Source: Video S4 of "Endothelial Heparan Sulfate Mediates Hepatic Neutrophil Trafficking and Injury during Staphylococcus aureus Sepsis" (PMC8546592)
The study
The authors alter heparan sulfate, a sulfated sugar chain on the inner surface of blood vessels, in mice, and examine neutrophils and liver damage in Staphylococcus aureus sepsis and after sterile liver injury. In Ndst1f/fTie2Cre+ mice the enzyme Ndst1 is inactivated in endothelial and myeloid cells, giving undersulfated heparan sulfate; Ndst1f/fTie2Cre– littermates are the wild-type controls.

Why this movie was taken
It is the sterile injury test, with no bacteria. The left liver lobe of a living, anaesthetised mouse is filmed by time-lapse intravital confocal microscopy, before and after a focal burn made by a 2-s two-photon laser exposure. Magenta: injected Ly6G-AF647 antibody, strong on neutrophils, weak in the sinusoids. Green: autofluorescence, showing tissue structure and the injury. The parts run one after the other, with title cards: part 1 Tie2Cre–, part 2 Tie2Cre+. Pre-injury: 10 s, one frame per second; post-injury: 25 min, one frame per 60 s. Scale bar 100 µm.

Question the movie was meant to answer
How do neutrophils behave around a sterile liver injury, and does this depend on the genotype?

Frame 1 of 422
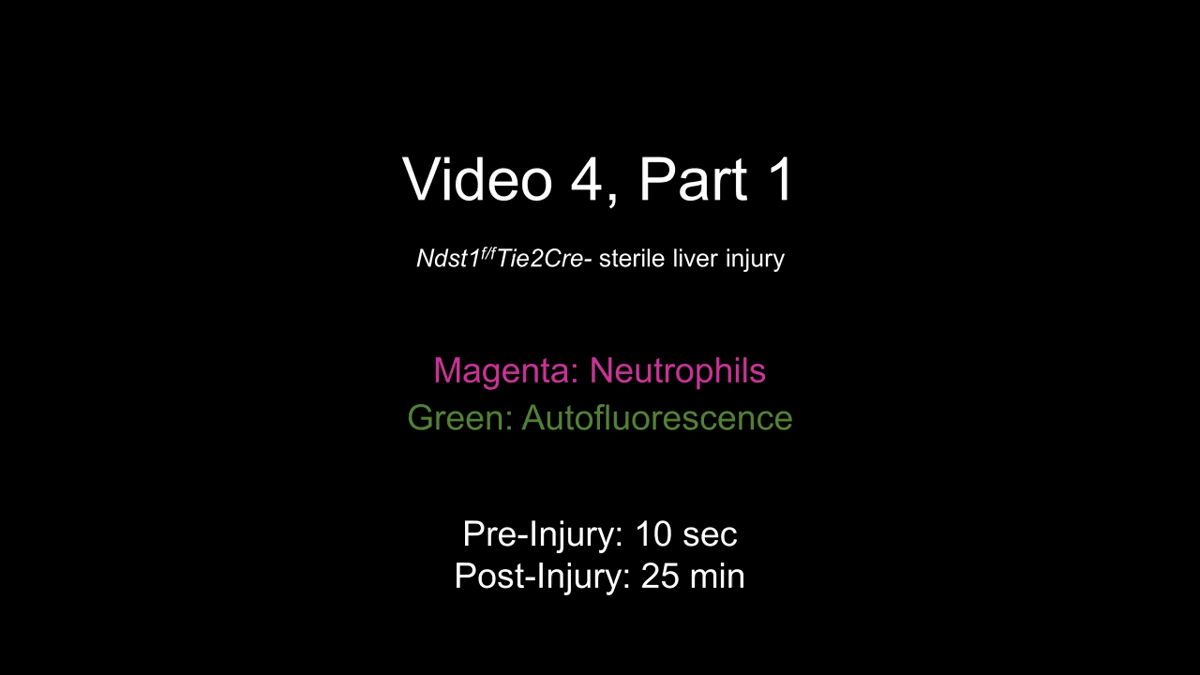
The system is the living mouse liver, where plates of hepatocytes are separated by sinusoids, narrow capillaries lined by fenestrated endothelium and patrolled by Kupffer cells. Endothelial cells carry heparan sulfate on their surface, and Ndst1 starts its sulfation by replacing N-acetyl groups with N-sulfate. From other work, these sulfated chains bind and present chemokines and can serve as ligands for L-selectin, so they can influence where neutrophils stop and which way they crawl.

A focal burn kills a small group of cells without bacteria. In other studies of sterile liver injury, dying cells release ATP and other danger signals, neutrophils adhere in nearby sinusoids through integrin Mac-1 and ICAM-1, and they follow chemokine gradients, then formyl peptides, toward the dead tissue, with early arrivals recruiting more by LTB4. The experiment asks whether this response needs fully sulfated endothelial and myeloid heparan sulfate. Ly6G will report the neutrophils, and autofluorescence the hepatocyte architecture and the burn.

No tissue is visible yet: the title card announces the Tie2Cre– control, whose Ndst1 is intact. It promises 10 s of baseline, which can reveal resident and passing neutrophils, then 25 min after injury, enough to follow early recruitment but not repair.

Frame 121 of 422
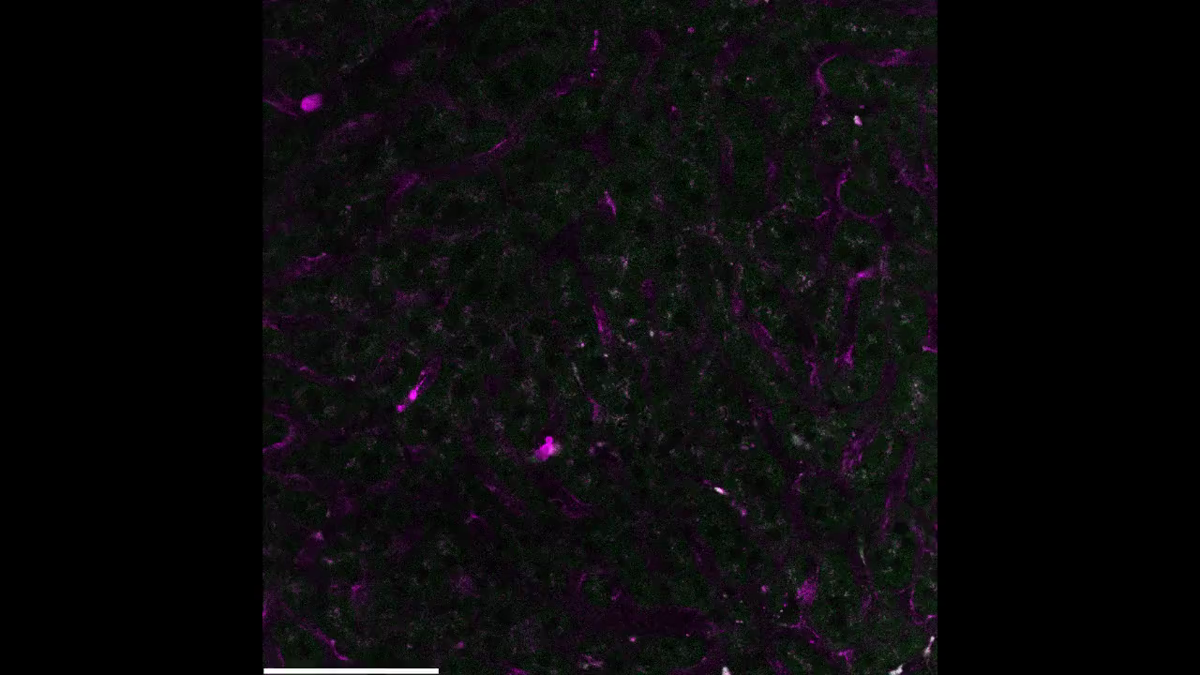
The control liver appears to be at rest, with no burn yet in the autofluorescence and only about three strongly Ly6G-positive cells or small clusters in a field nearly 400 µm wide. This sparse baseline suggests that few neutrophils are held here before injury, so later accumulation can be judged against it. One neutrophil is rounded, and another signal is drawn out along a narrow channel, as expected for a cell squeezed into a sinusoid. A third is lobed and partly overlaps autofluorescent material; it could be a neutrophil touching a Kupffer cell, or two cells together, but one frame cannot tell.

Weak Ly6G signal outlines the branching sinusoids, probably from antibody in plasma or bound at the vessel wall. Between them, hepatocytes form continuous plates with dim cytoplasm and dark round nuclei. Small spots bright in both channels are probably autofluorescent granules such as lipofuscin, not neutrophils. Crawling and adhesion cannot be judged from this single view.

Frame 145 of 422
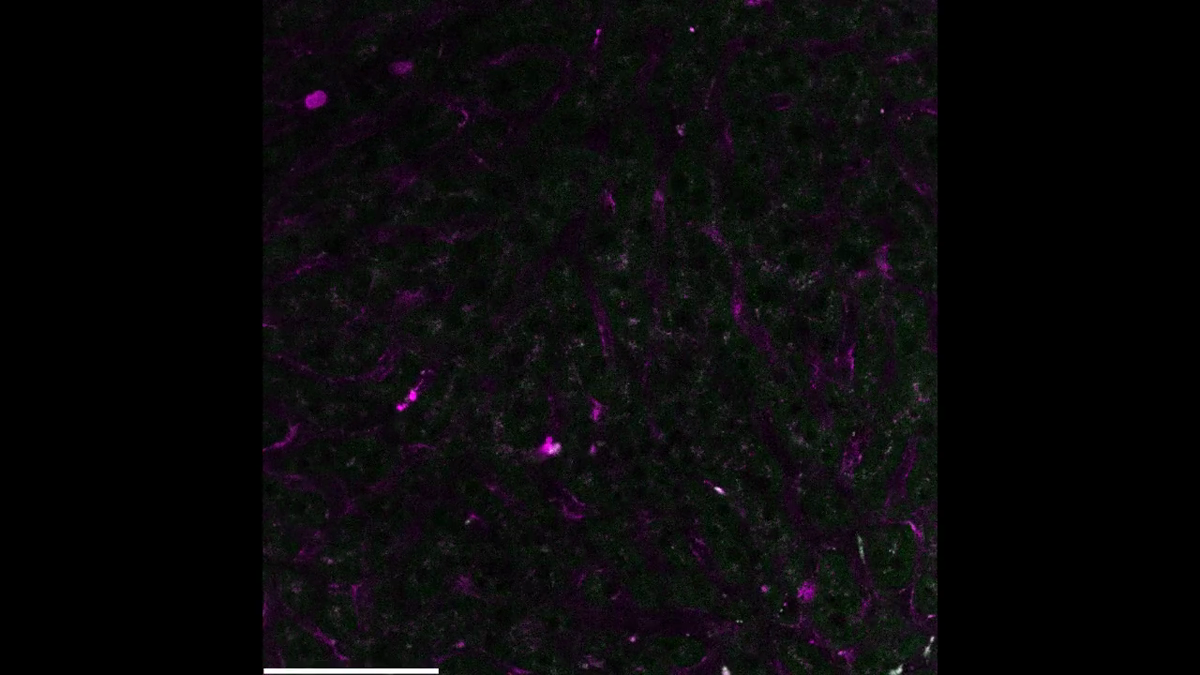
The control liver remains at baseline, with no burn and no convincing recruitment over these few seconds. The three strongly Ly6G-positive cells or clusters keep their places beside the same sinusoids, so they are held in the vessels, by adhesion or by trapping in a narrow lumen, rather than carried along by blood. Crawling by a micrometre or so could go unseen in this time.

A second rounded Ly6G-positive cell comes into view near the first, but sinusoid segments fade and reappear at the same time, so breathing or heartbeat has probably shifted the optical plane and revealed a cell already there. The resting count is therefore slightly higher than three and depends on depth. The lobed cluster now shows its strongly Ly6G-positive part beside a distinct autofluorescent part, which favours a neutrophil touching another cell, possibly a Kupffer cell, though a single cell with autofluorescent contents is not excluded.

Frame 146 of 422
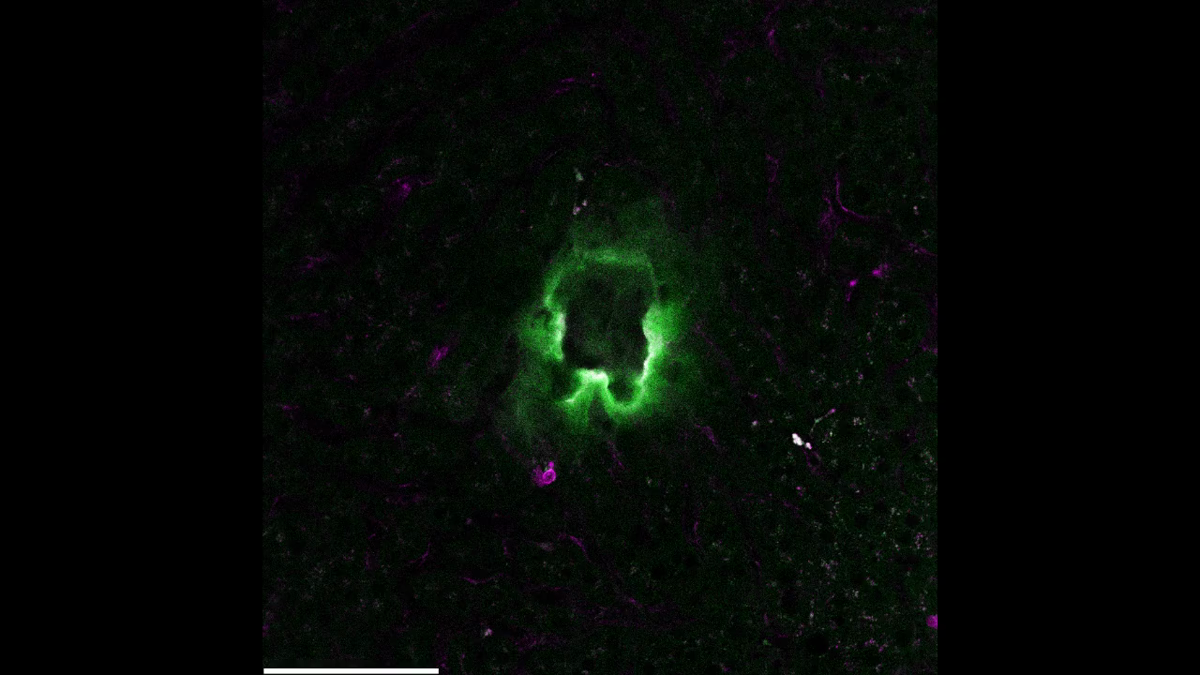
The laser has now killed a patch of the control liver, and neutrophils have not yet gathered around it. Hepatocyte texture and sinusoids cannot be made out in a dark core about 50 µm wide and 75 µm long, a few hepatocytes across. The intense autofluorescence at its edge probably comes from heat-denatured, cross-linked protein, fading into less damaged tissue. The scalloped lower border may follow cell or vessel boundaries.

One Ly6G-outlined rounded cell, with a diffuse Ly6G-positive patch beside it, lies roughly 40 µm from the rim. Sinusoids away from the burn return to within about 2 µm of their baseline places, yet this cell sits about 15 µm farther out than the earlier lobed cluster. The cluster may have been pushed outward or moved before filming resumed, or this may be another neutrophil. An elongated Ly6G signal on the line of the baseline neutrophil's channel also lies about 60 µm from the rim. Neither cell's closeness therefore shows recruitment.

Weak sinusoidal Ly6G is fainter across the field, at less than half its baseline level. Because this includes vessels far from the burn, it could reflect changed settings or antibody level, and does not prove lost blood flow.

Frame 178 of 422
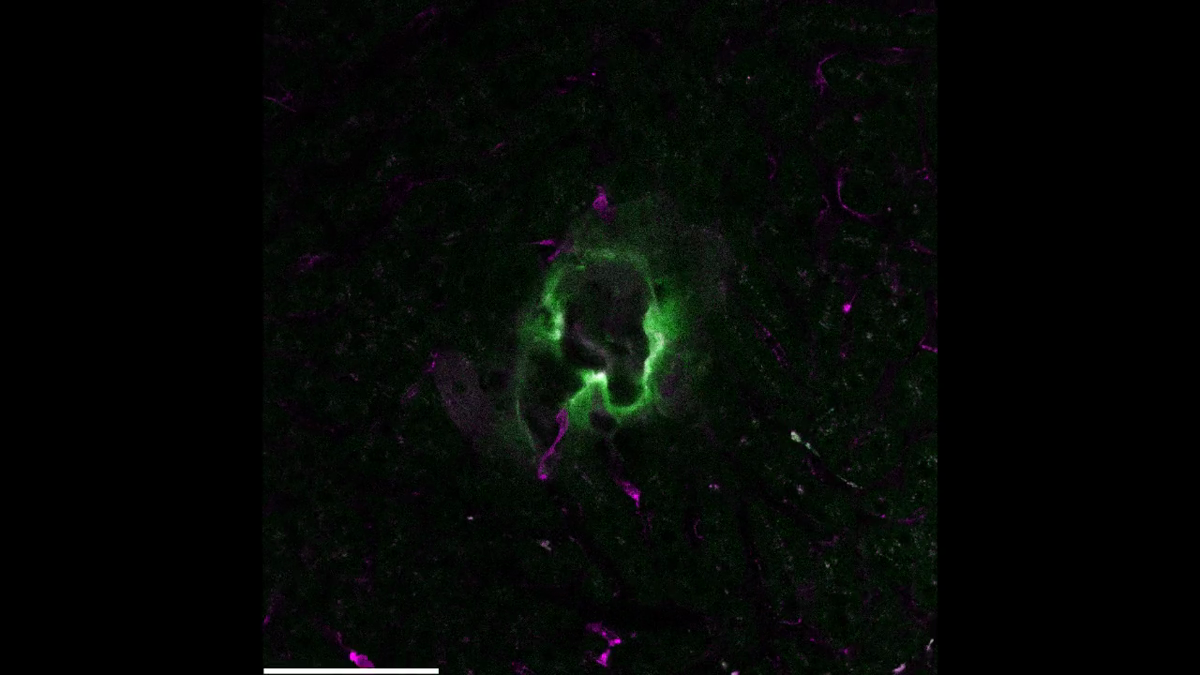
Over about 13 min after the burn, the control liver has begun recruiting neutrophils, which come from several sides. The Ly6G-positive cell or pair near the rim stayed put for about six minutes, then spread toward the injury and now forms a strand about 40 µm long reaching the autofluorescent border. This is long for one neutrophil, so two may be in line, probably inside a sinusoid. A second neutrophil came into view at about 7 min on the same side and advanced roughly 30 µm in six minutes. A third appeared at about 8 min on the flank of the burn and crawled along a curved path of about 60 µm to its far rim, at about 12 µm per minute, probably following a sinusoid. A delay followed by movement toward the rim from separate directions fits danger signals and a chemoattractant gradient, though neither is seen here. Another cell just outside the far rim appears only in this last view, when the focal plane shifts.

Just outside the burn, hepatocytes gradually filled with diffuse signal that spares their round nuclei. In one, the Ly6G signal rose more than twofold over about ten minutes while its autofluorescence hardly changed. It therefore probably lost membrane integrity and admitted antibody, suggesting delayed damage beyond the core.

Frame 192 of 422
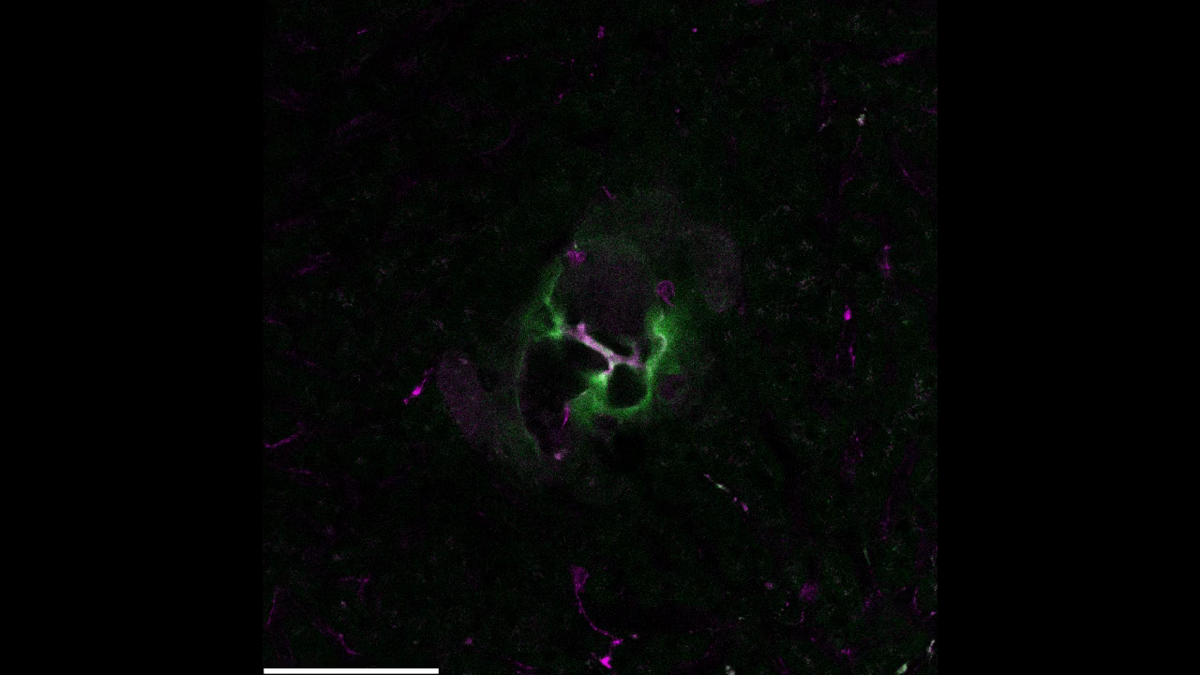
Individual neutrophils are now reaching the burn border in the control liver, but no dense swarm has formed. The cell that crawled around from the flank rounds up from a stretched shape, reaches the rim early in this interval and stays there, edging slightly inward. A second neutrophil, about 10 µm across, appears at another part of the rim. This pattern of arrival and arrest fits guidance toward dead tissue, probably followed by adhesion or a physical barrier. The earlier strand keeps its leading end at the border while its rear draws up by about 20 µm, as expected when a migrating cell retracts its tail, and then fades. Two other nearby cells edge toward the burn before fading; they may have crawled on or left the optical plane, which shifts at the same time.

The response also reaches farther out. A neutrophil that began roughly 120 µm from the rim pushes its front about 30 µm toward the burn in these six minutes, drawing a thin, beaded Ly6G-positive tail behind it.

A branching structure inside the core, positive in both channels, now shows clearly; it may be a coagulated sinusoid that trapped antibody, though nothing here shows blood flow. The patches of diffusely labelled hepatocytes outside persist, supporting lasting membrane damage rather than flicker.

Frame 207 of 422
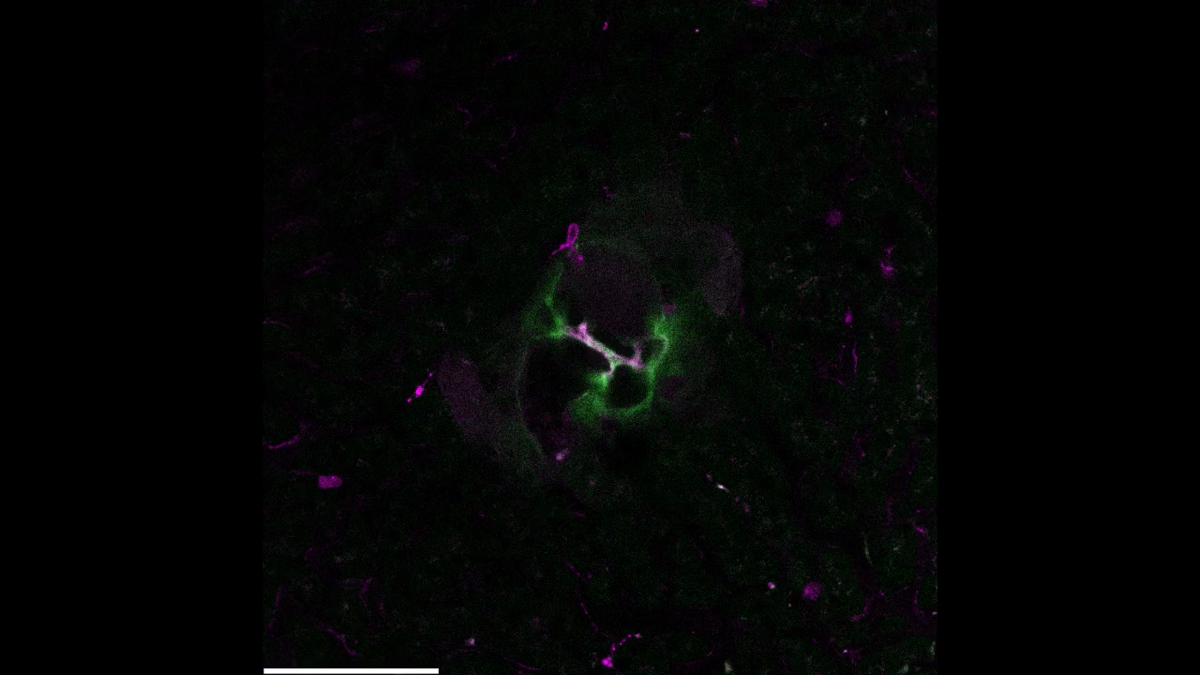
A second neutrophil joins the first at one point on the burn rim, making a small pair rather than a swarm. The first cell stays there, changing shape. The newcomer appears at about 23 min and moves about 15 µm along the rim in two minutes, its Ly6G-outlined body trailing or extending thin processes until it touches the first. Crawling fits better than drift, because the burn edge beside it stays put. The first arrival may have released LTB4, or both cells may simply have followed the same sinusoid; the movie cannot separate these.

The neutrophil at the opposite rim shrinks to a spot and disappears, with only a weak patch there at the end. Its arrest was therefore brief, or it moved out of the optical plane. The distant neutrophil advances its front several micrometres more, to about 80 µm from the rim, and then its body fades, leaving a beaded trail. A beaded Ly6G-positive cell some 50–60 µm away stays where it is, within a few micrometres of the elongated neutrophil seen before injury, so not every nearby neutrophil migrates. Two rounded cells also appear over 100 µm away, showing no approach so far. The core and its labelled branching structure are unchanged.

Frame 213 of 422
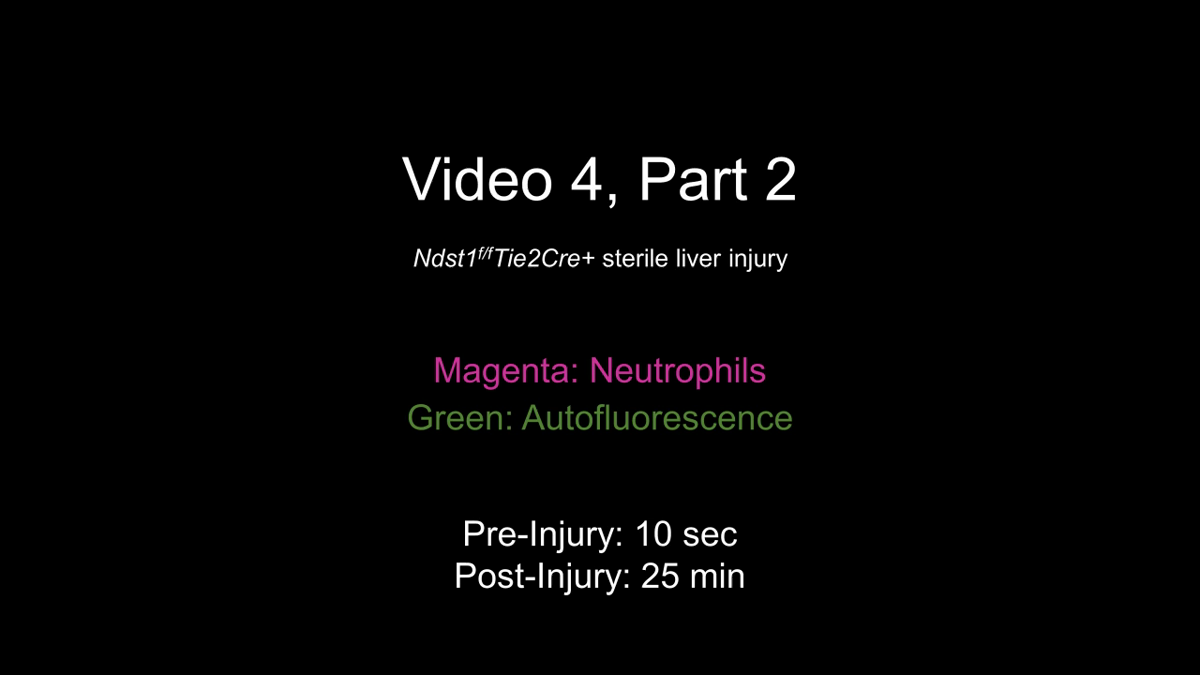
The comparison now moves to a Tie2Cre+ mouse, whose endothelial and myeloid cells lack Ndst1; only the title card is visible, so nothing can yet be said about its liver. Because N-sulfation prepares the chain for later modifications, losing Ndst1 usually lowers O-sulfation too, although Ndst2 can leave some sulfate. Hepatocytes should keep normal heparan sulfate, since Tie2Cre does not target them.

In other inflamed tissues, endothelial Ndst1 loss weakens L-selectin binding and chemokine presentation, reducing neutrophil entry. Liver sinusoids depend less on selectins, so recruitment here might be weaker, misdirected or little changed.

The control sets the reference: neutrophils approached individually over minutes, and two were paired at the rim in its last view, without a swarm. With so few cells, one thin optical plane and one field per genotype, only a large difference would be persuasive. Baseline neutrophil number and burn size must be compared first.

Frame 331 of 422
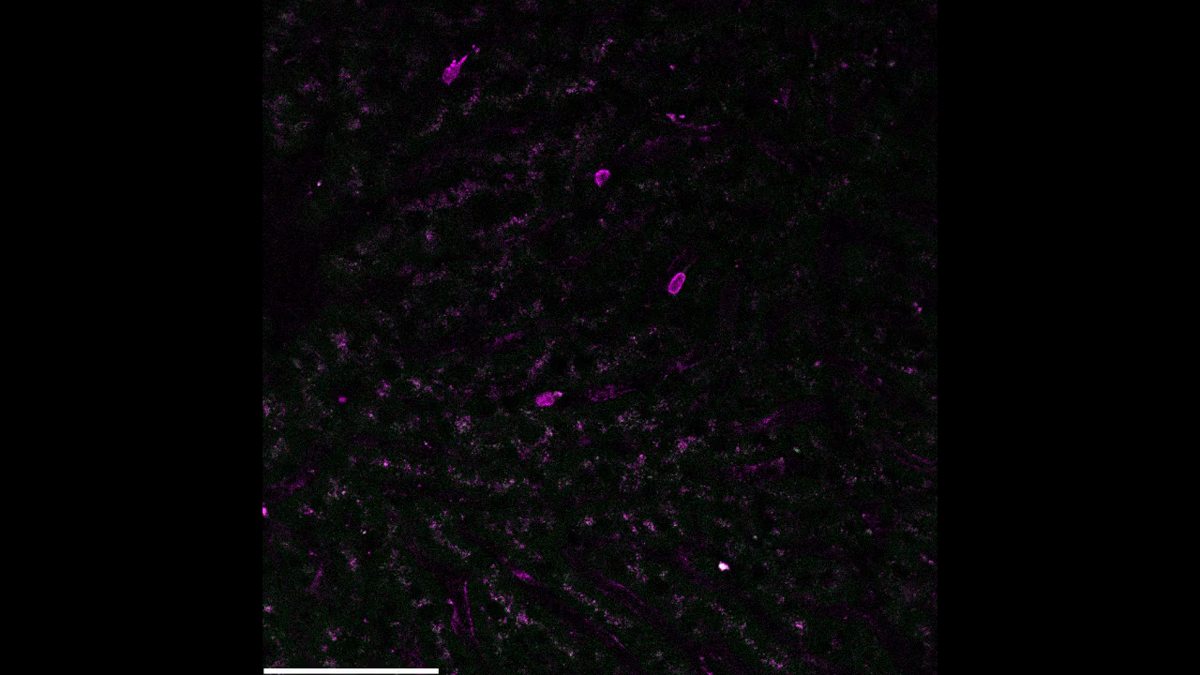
The Tie2Cre+ liver appears to be at rest, with no burn in the autofluorescence and four clearly Ly6G-positive neutrophils across a field of similar width to the control's. Resting neutrophil number is therefore close to the control's three to four, so this field gives no hint that undersulfated heparan sulfate empties or crowds the sinusoids beforehand, though such small counts could hide a moderate difference.

One neutrophil is a smooth oval about 15 µm long and 8 µm wide with Ly6G outlining its surface, probably fitted to a sinusoid. Another is compact, a third carries a small knob, and a fourth has a drawn-out, beaded extension. These last two shapes could be polarised cells with a trailing uropod, but one view cannot show crawling.

Weak Ly6G marks patchy sinusoid segments, while hepatocyte autofluorescence is much dimmer than in the control, hiding most nuclei. Depth or settings could explain this, so signal intensities should not be compared between genotypes.

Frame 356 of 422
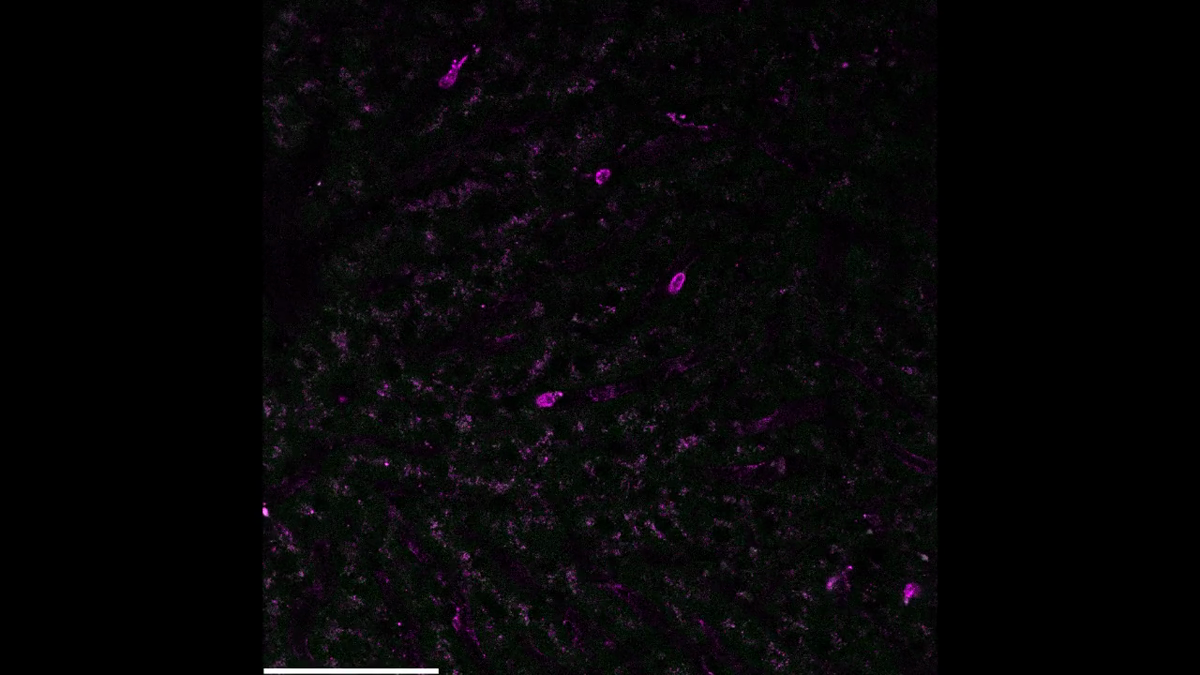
The Tie2Cre+ liver stays at baseline, and its four neutrophils are held in place for these few seconds, as in the control. Undersulfated heparan sulfate therefore does not prevent cells from being retained in sinusoids, whether by adhesion or by a narrow lumen. One of the four, with the beaded extension, stretches: its body shifts perhaps 2 µm away from its fixed, now forked tail while its neighbours stay put. This could be slow crawling with a trailing uropod, but it is close to the limit of what can be judged.

Another Ly6G-positive cell shows briefly at the field edge and is gone in the next views while nearby tissue holds still, which fits a neutrophil carried past by blood.

Two further Ly6G-positive cells come into view at the end, as a bright autofluorescent granule disappears. A breathing-related depth shift has probably revealed them, so resting number may be nearer six than four, and this is not recruitment.

